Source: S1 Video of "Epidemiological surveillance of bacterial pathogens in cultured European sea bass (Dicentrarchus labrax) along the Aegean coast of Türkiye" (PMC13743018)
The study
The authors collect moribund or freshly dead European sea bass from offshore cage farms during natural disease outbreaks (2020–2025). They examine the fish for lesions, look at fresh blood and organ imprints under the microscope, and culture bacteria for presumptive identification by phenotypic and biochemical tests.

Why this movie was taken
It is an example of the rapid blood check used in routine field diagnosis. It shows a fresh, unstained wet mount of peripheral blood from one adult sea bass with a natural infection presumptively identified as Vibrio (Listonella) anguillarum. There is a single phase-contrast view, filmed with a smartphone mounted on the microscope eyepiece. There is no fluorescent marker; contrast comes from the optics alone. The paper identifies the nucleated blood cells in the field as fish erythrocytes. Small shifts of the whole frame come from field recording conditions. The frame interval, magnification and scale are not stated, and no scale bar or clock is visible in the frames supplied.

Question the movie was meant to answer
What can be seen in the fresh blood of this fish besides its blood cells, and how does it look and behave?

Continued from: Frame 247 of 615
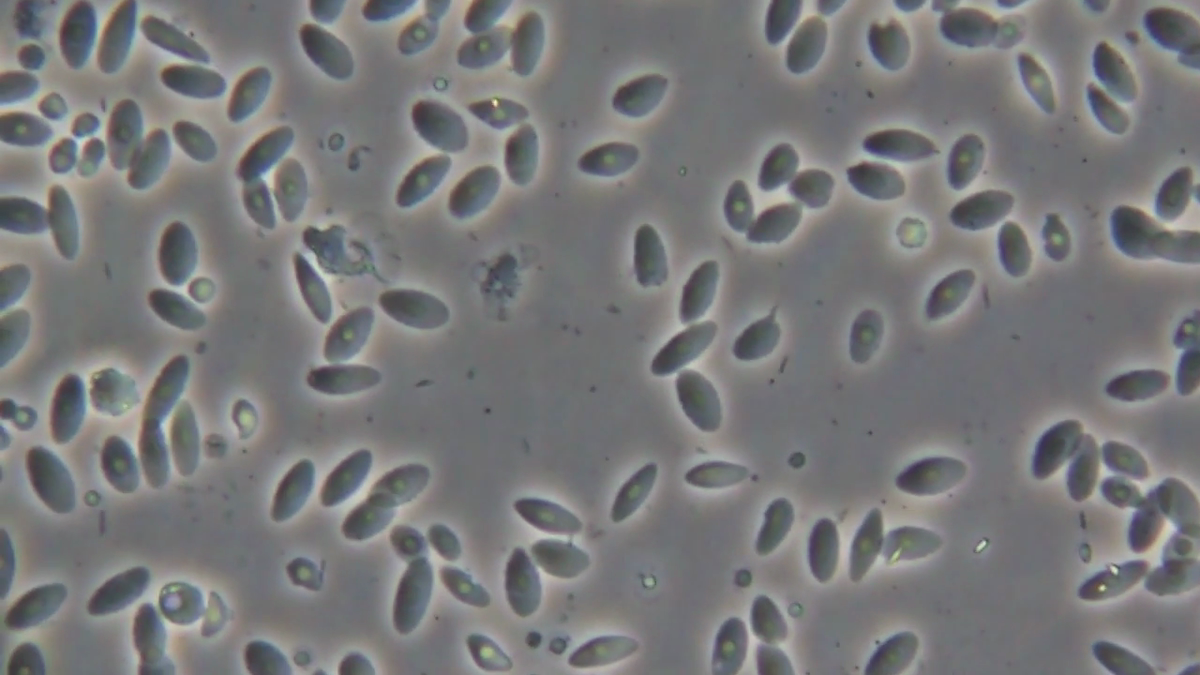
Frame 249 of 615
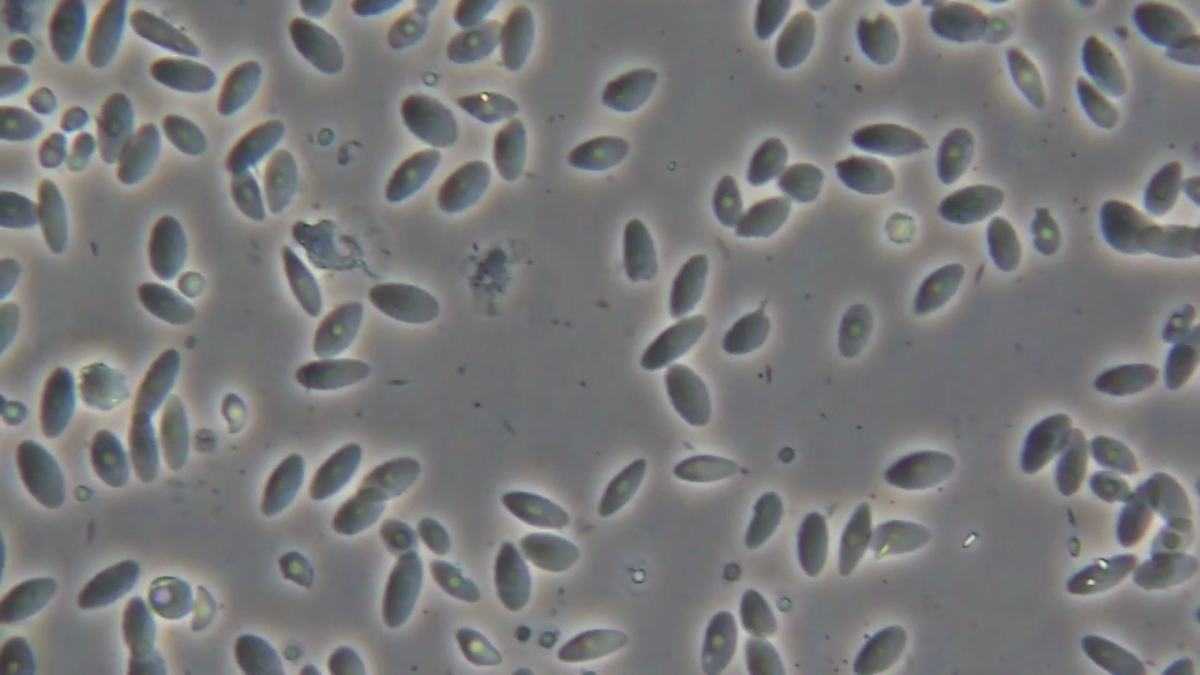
The rod that turned away from the possible leukocyte probably keeps swimming outward, now on a straight course, as expected of a flagellated cell running between turns. Allowing for the shared shift of the field, it advances about a quarter of an erythrocyte length, roughly along its own long axis, past the paired oval erythrocytes. These cells, the round cell touching them and the scalloped cell all keep their spacing, so plasma flow is a poor explanation. Such a short step between consecutive samplings also makes replacement by another rod less likely than before. The rod darkens and sharpens on the way, probably because it rises or sinks into the focal plane. Without a known frame interval, no speed can be given.

A fine line now shows in the cleft between the three touching erythrocytes above, perhaps a rod, but focus could equally produce it. The spiky erythrocyte keeps its projection, the scalloped cell does not change shape, and no lysis is visible.

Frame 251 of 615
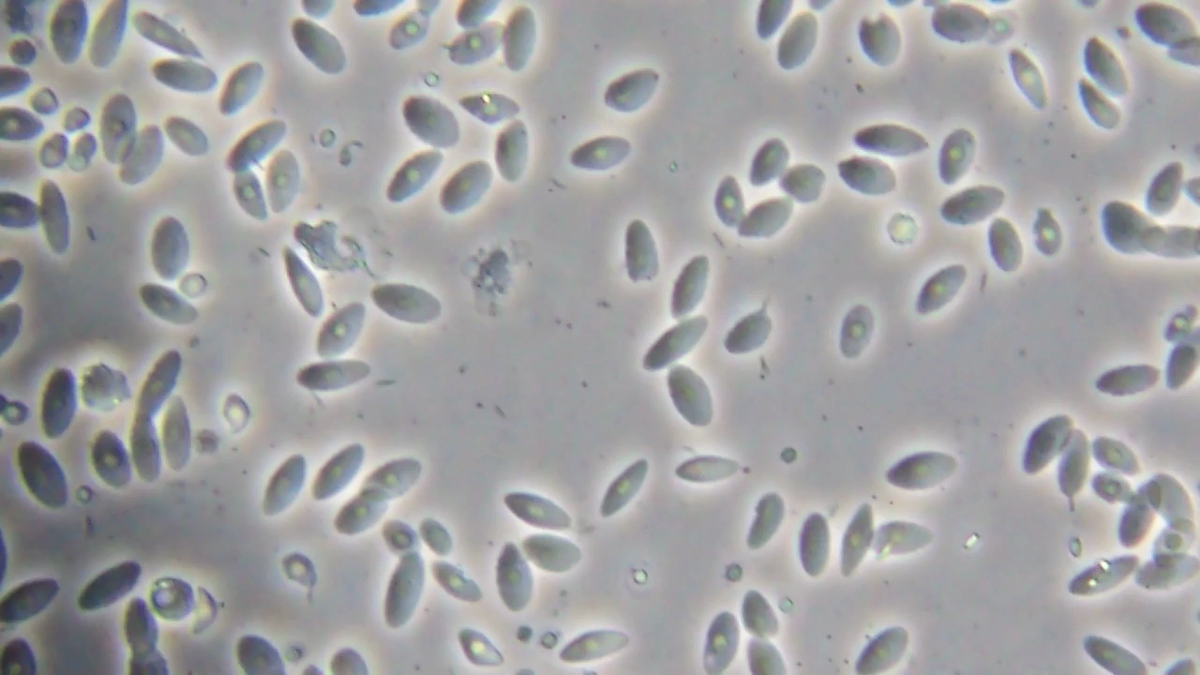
Motile rods are still striking cell ends, and a small irregular cell at lower left now meets one. The cell was compact with one pointed corner, and now carries a thin tail longer than that point. A rod had come in from above and lay along this edge just before, so I favour a rod pressed against the cell over a process grown by it. The field brightens and focus shifts in the same step, which could exaggerate the change.

The clearest approach is at the right. A rod lying free below an erythrocyte is now joined to its lower tip as a narrow tail, while the round speck beneath keeps its place. Another rod appears just under the lowest of the three touching erythrocytes near the granular mass.

The rod that escaped the possible leukocyte has run one step farther, past the paired oval erythrocytes and towards a slender one to their left, its axis now slightly tilted. The possible leukocyte still captures nothing, and no cell visibly lyses.

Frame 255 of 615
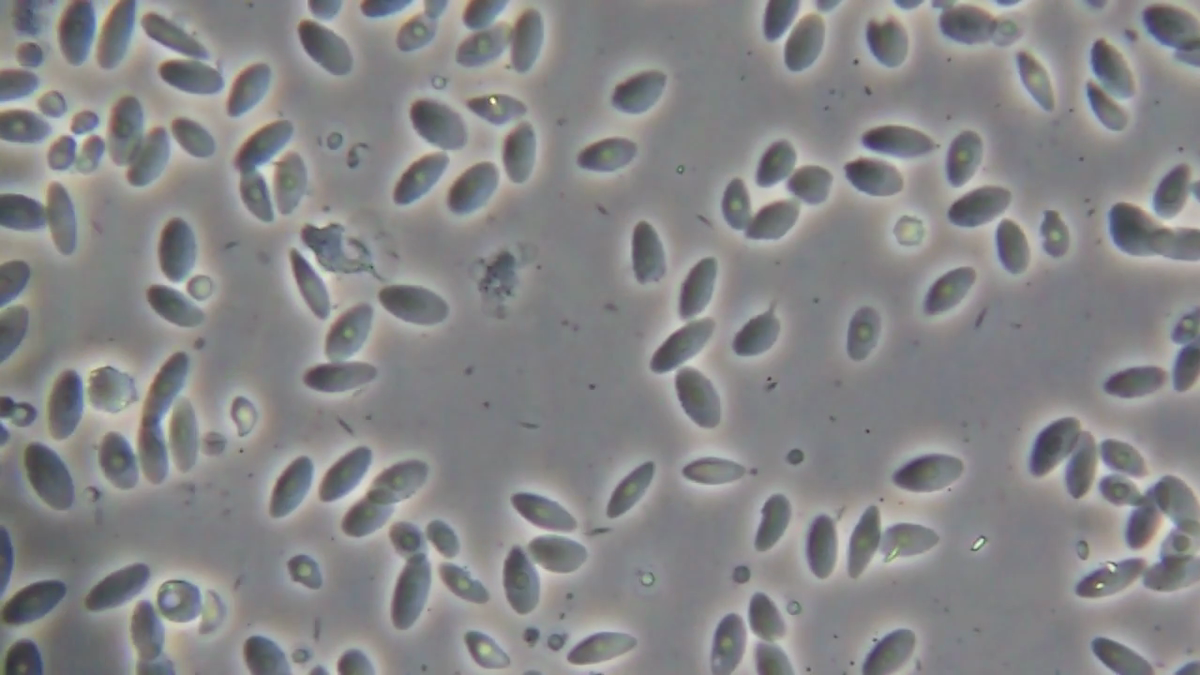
The rod that gave the small irregular cell its tail has now left it, which supports brief contact over a process grown by the cell. The tail first separates as a short rod lying just below the cell, then moves farther off in the next step, and the cell is compact again. A refocused tail should fade in place rather than come away whole and travel. The narrow tail on the right-hand erythrocyte also disappears while the round speck below it stays, so that contact was probably brief too.

The rod beneath the lowest of the three touching erythrocytes swims away from it. In successive steps it moves outward, roughly along its long axis, by about a third to half an erythrocyte length. The three cells hold their contacts, so drift cannot explain the widening gap; flagellar propulsion would.

The spiky erythrocyte keeps its main projection, still the exception to these passing contacts. The possible leukocyte captures nothing visibly, and no erythrocyte lyses.

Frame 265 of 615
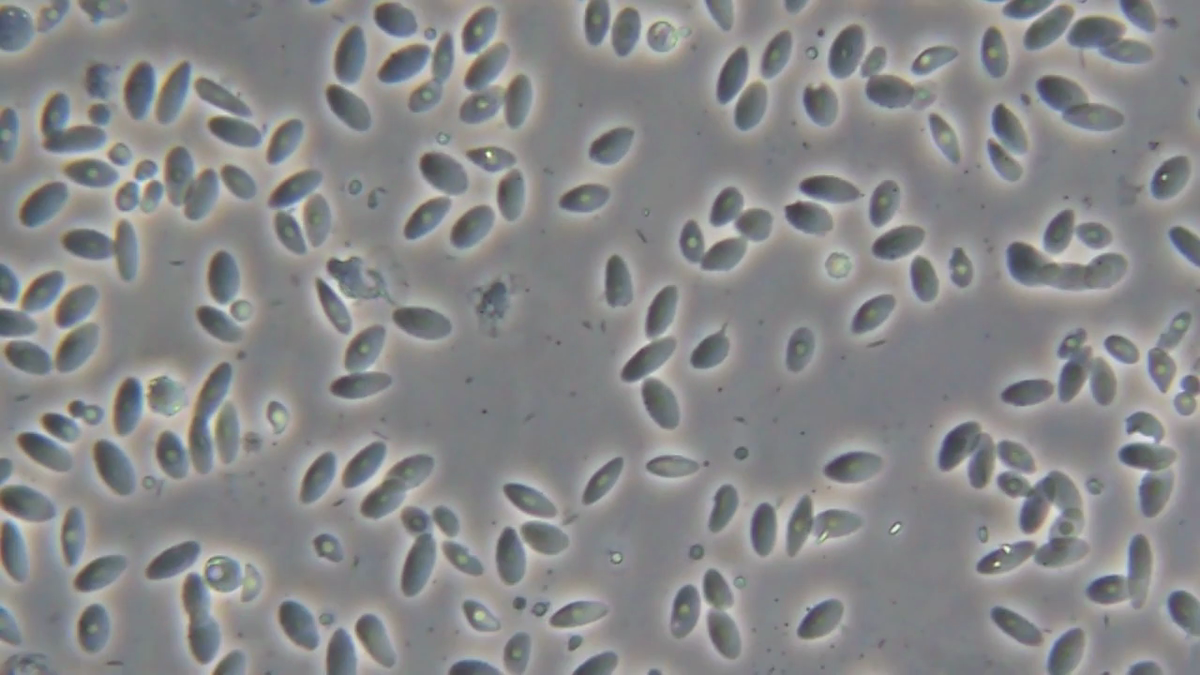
Motile rods keep moving independently around the small irregular cell at lower left, showing that swimming continues after its tail came away. One rod, first lying well to the side, passes diagonally above the cell and on towards the row of erythrocytes beyond, covering more than an erythrocyte length in ten frames. The rod that had formed the tail comes back and ends close beside the cell without visible attachment. The rod beneath the lowest of the three touching erythrocytes turns with little net advance and fades. The one that escaped the possible leukocyte apparently met the slender erythrocyte in its path, turned flat and ran back into open plasma.

The erythrocytes look smaller and more numerous because the view is zoomed out; their smearing at the right during this change is not deformation. The wider field brings a curved chain of overlapping erythrocytes fully into view, probably stacked in the preparation, and a notched, possibly damaged cell. Yet most red cells remain smooth and intact. The spiky erythrocyte keeps its projection, and the possible leukocyte captures nothing visibly.

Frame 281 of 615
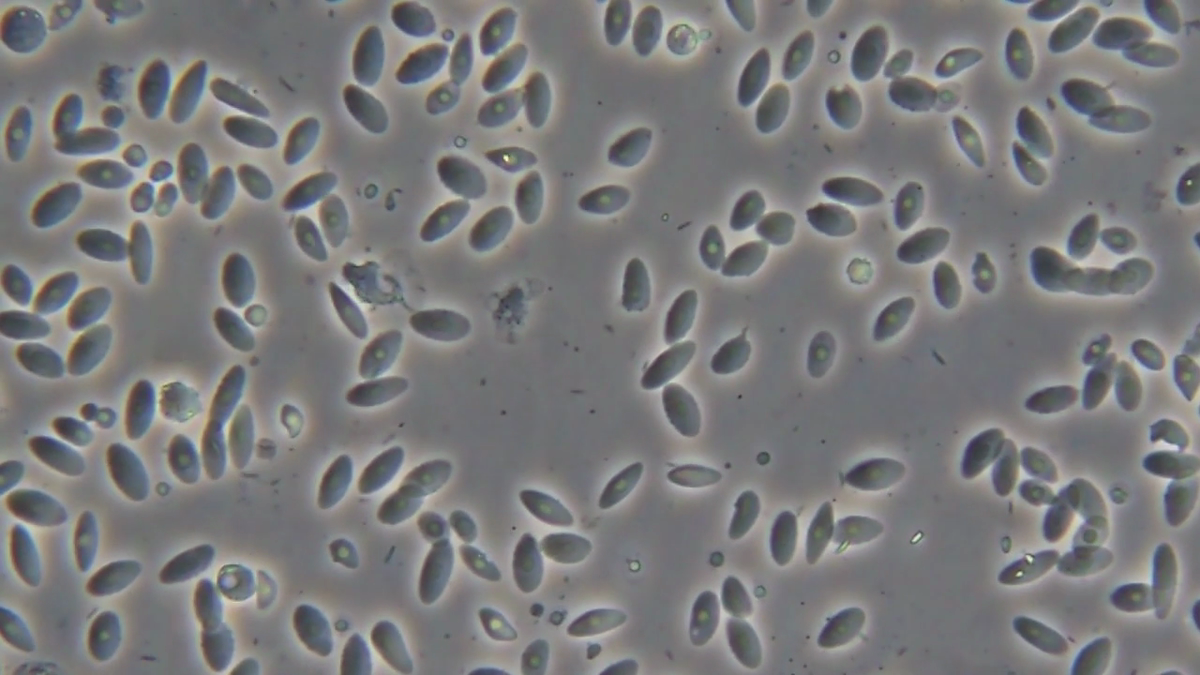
A motile rod skirts an erythrocyte on the right and then turns away, again suggesting that the bacteria meet red cells without staying attached. It starts nearly flat below a tilted, isolated erythrocyte, slides along its lower flank, fades at its far tip, then leaves at a new angle and heads into open plasma, roughly along its own axis. The neighbouring erythrocytes keep their spacing, so flow cannot easily explain this path. The fading fits a rod tipping or leaving focus during the turn, and the path is followed without a long gap.

Other contacts are just beginning. A rod standing free beside an erythrocyte near the bright particles ends against its left tip, and a rod lying free beside two overlapping erythrocytes at upper right ends standing on them as a fine spike. Whether these persist is open.

The spiky erythrocyte keeps its projection; its apparent length varies a little with focus. The overlapping chain holds its form, the possible leukocyte captures nothing visibly, and no erythrocyte lyses.

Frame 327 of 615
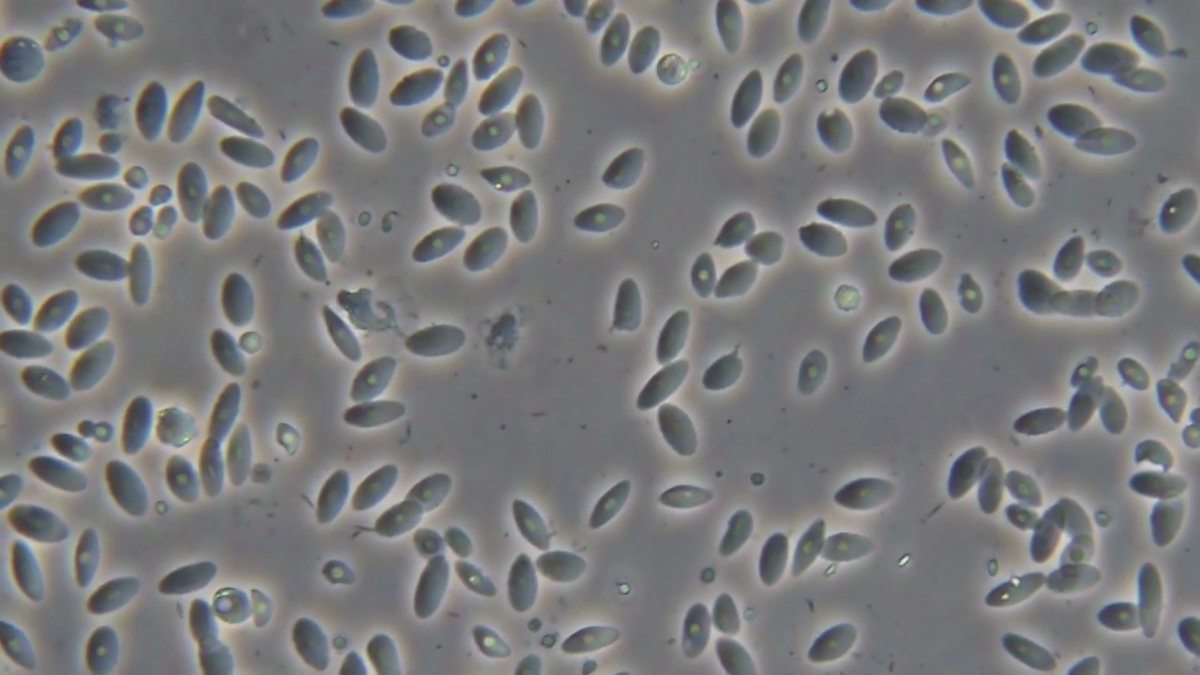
The motile rod that left the tilted erythrocyte on the right keeps steering itself through open plasma and meets other red cells. It swings from oblique to nearly flat, backs a little, turns nearly upright and runs on to the right-hand cluster. There it presses along the flank of the outermost erythrocyte, backs off, returns, and finally rounds the cell's lower end, where it shows as a faint line in mid-turn. The surrounding erythrocytes keep their spacing, so self-propulsion with reversals explains this better than flow.

The spike on the two overlapping erythrocytes comes off early, but a rod hovering beside them stands against the pair once more before leaving again, so single rods can revisit the same cells. The contact at the left tip near the bright particles is gone.

New contacts replace them: the upright central erythrocyte gains a thin projection at its base, and rods reach the left end of an overlapping pair at lower left. The spiky erythrocyte keeps its main projection, the possible leukocyte captures nothing visibly, and no erythrocyte lyses.

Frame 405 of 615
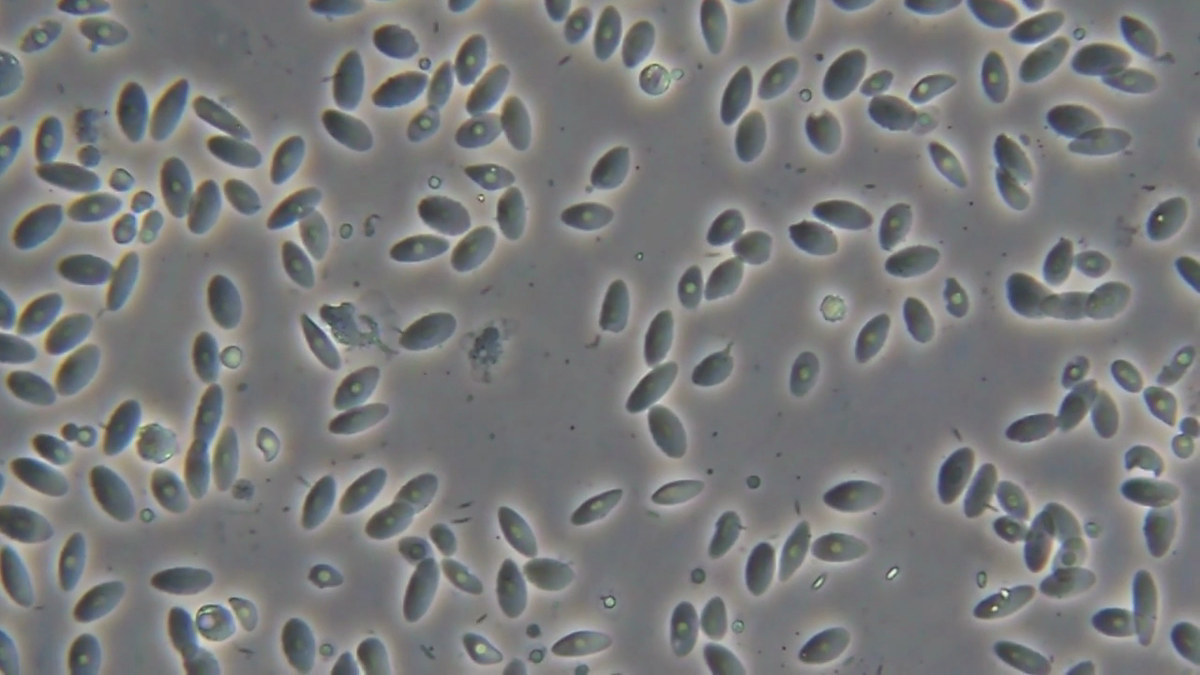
Swimming rods keep exchanging contacts with the erythrocytes, and one red cell on the left has itself been turned. This slender erythrocyte pivots from nearly upright to clearly tilted, mostly early in the interval, while staying against its neighbour, whose angle hardly changes. Erythrocytes cannot crawl, so a weak local current or knocks from rods probably turned it; no push is seen. Later a small point shows at its free lower tip and becomes a short tail, probably a newly arrived rod.

Nearby, a rod reaches the left tip of two overlapping erythrocytes and is then gone. Rods hang about the overlapping pair at lower left and the small round cell beneath it for much of the interval, then clear off. The rod that rounded the right-hand cluster swims away below it. New fine points appear on several erythrocytes toward the lower right.

The upright central erythrocyte loses its basal projection partway through. That body does not swim off: it hangs just below the cell and comes to rest against a small rod-shaped particle, so it could be a non-swimming bacterium or debris. The spiky erythrocyte keeps its spike, the possible leukocyte captures nothing visibly, and no erythrocyte lyses.

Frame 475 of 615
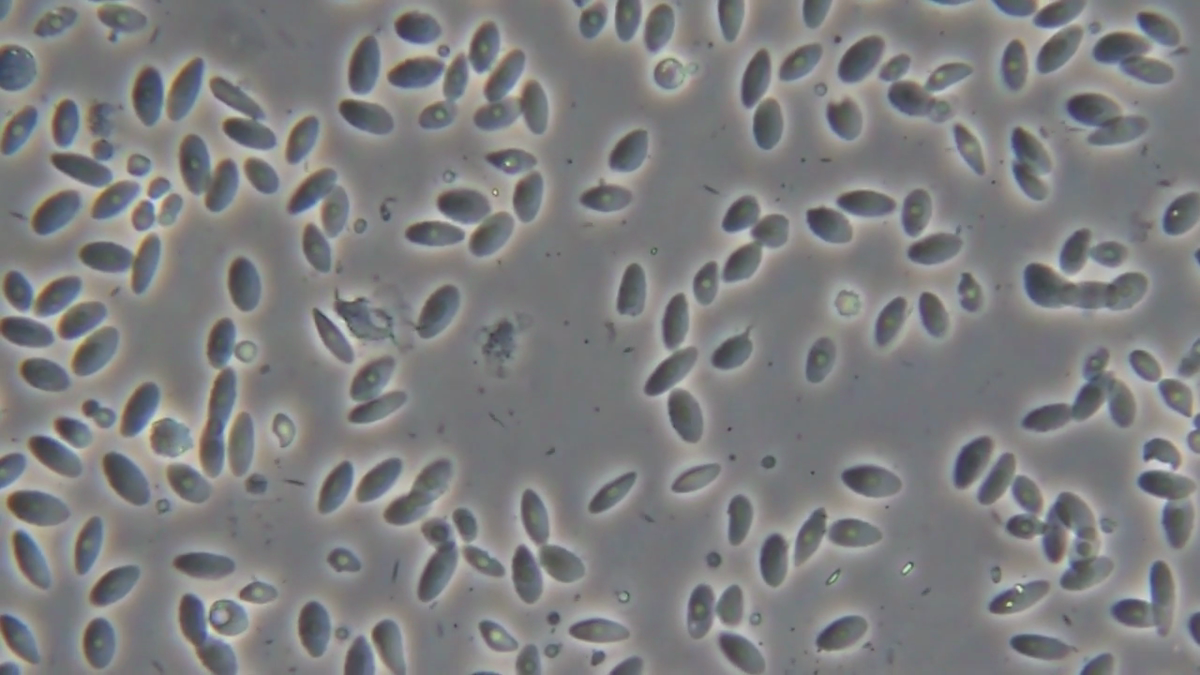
Swimming rods are still trading one red cell for another. The tail on the slender erythrocyte at left comes off early, and within a few frames a rod points from the tip of the oval erythrocyte just below it, then swims free: one rod visiting two cells in turn. Later a rod again touches the slender cell's tip, leaves it, and ends lying close to the oval cell. The body that had hung on the upright central erythrocyte stays just below it, clumped with a small particle and only drifting, unlike the swimmers around it.

The erythrocyte beside the ragged granular mass pivots to a steeper angle while staying close to the mass. As with the slender cell earlier, weak local flow or bacterial knocks could turn it; a strand from the mass might also have been tugging it.

Rods keep changing place and angle near the dark round body beyond the possible leukocyte, which visibly captures none. The spiky erythrocyte keeps its projection, and no erythrocyte visibly lyses.

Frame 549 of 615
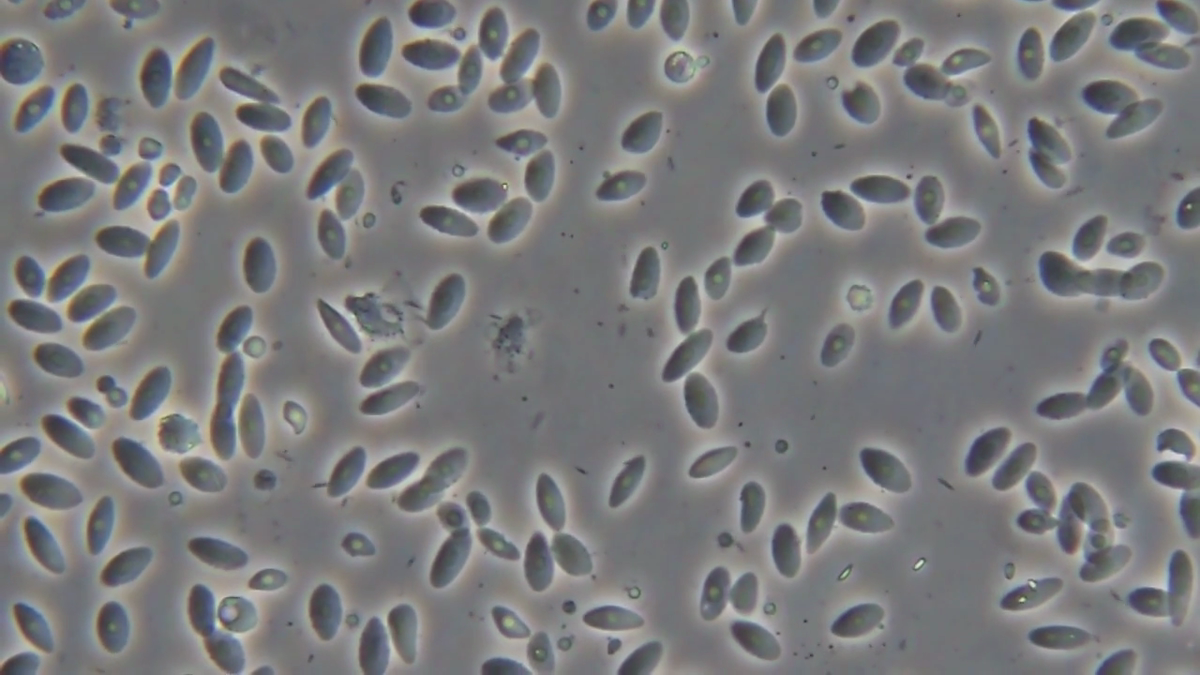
Motile rods keep redistributing between open plasma and cell surfaces. Beside the dark round body past the possible leukocyte, a rod first lies nearly flat and others later stand upright; two of them cross, part and swim off. One of these runs straight to an erythrocyte below the ragged mass and now shows as a fine tail at its edge, so here the whole journey from plasma to contact is seen. Two short rods appear late beside the upper cell of the overlapping erythrocyte stack, then are gone while the stack stays put, as expected of swimmers leaving focus. Blurred rods now cross the central plasma.

Bodies without motors also turn. An isolated erythrocyte at lower right swings from nearly flat to clearly tilted, mostly late, while its neighbours hold their angles. A weak local current or knocks from rods could do this, so turning alone is poor evidence of swimming; directed travel remains better evidence. The isolated bright rod-like particles keep their tilt and their place, and serve as a passive comparison.

The spiky erythrocyte keeps its spike, the possible leukocyte captures nothing visibly, and no erythrocyte visibly lyses.

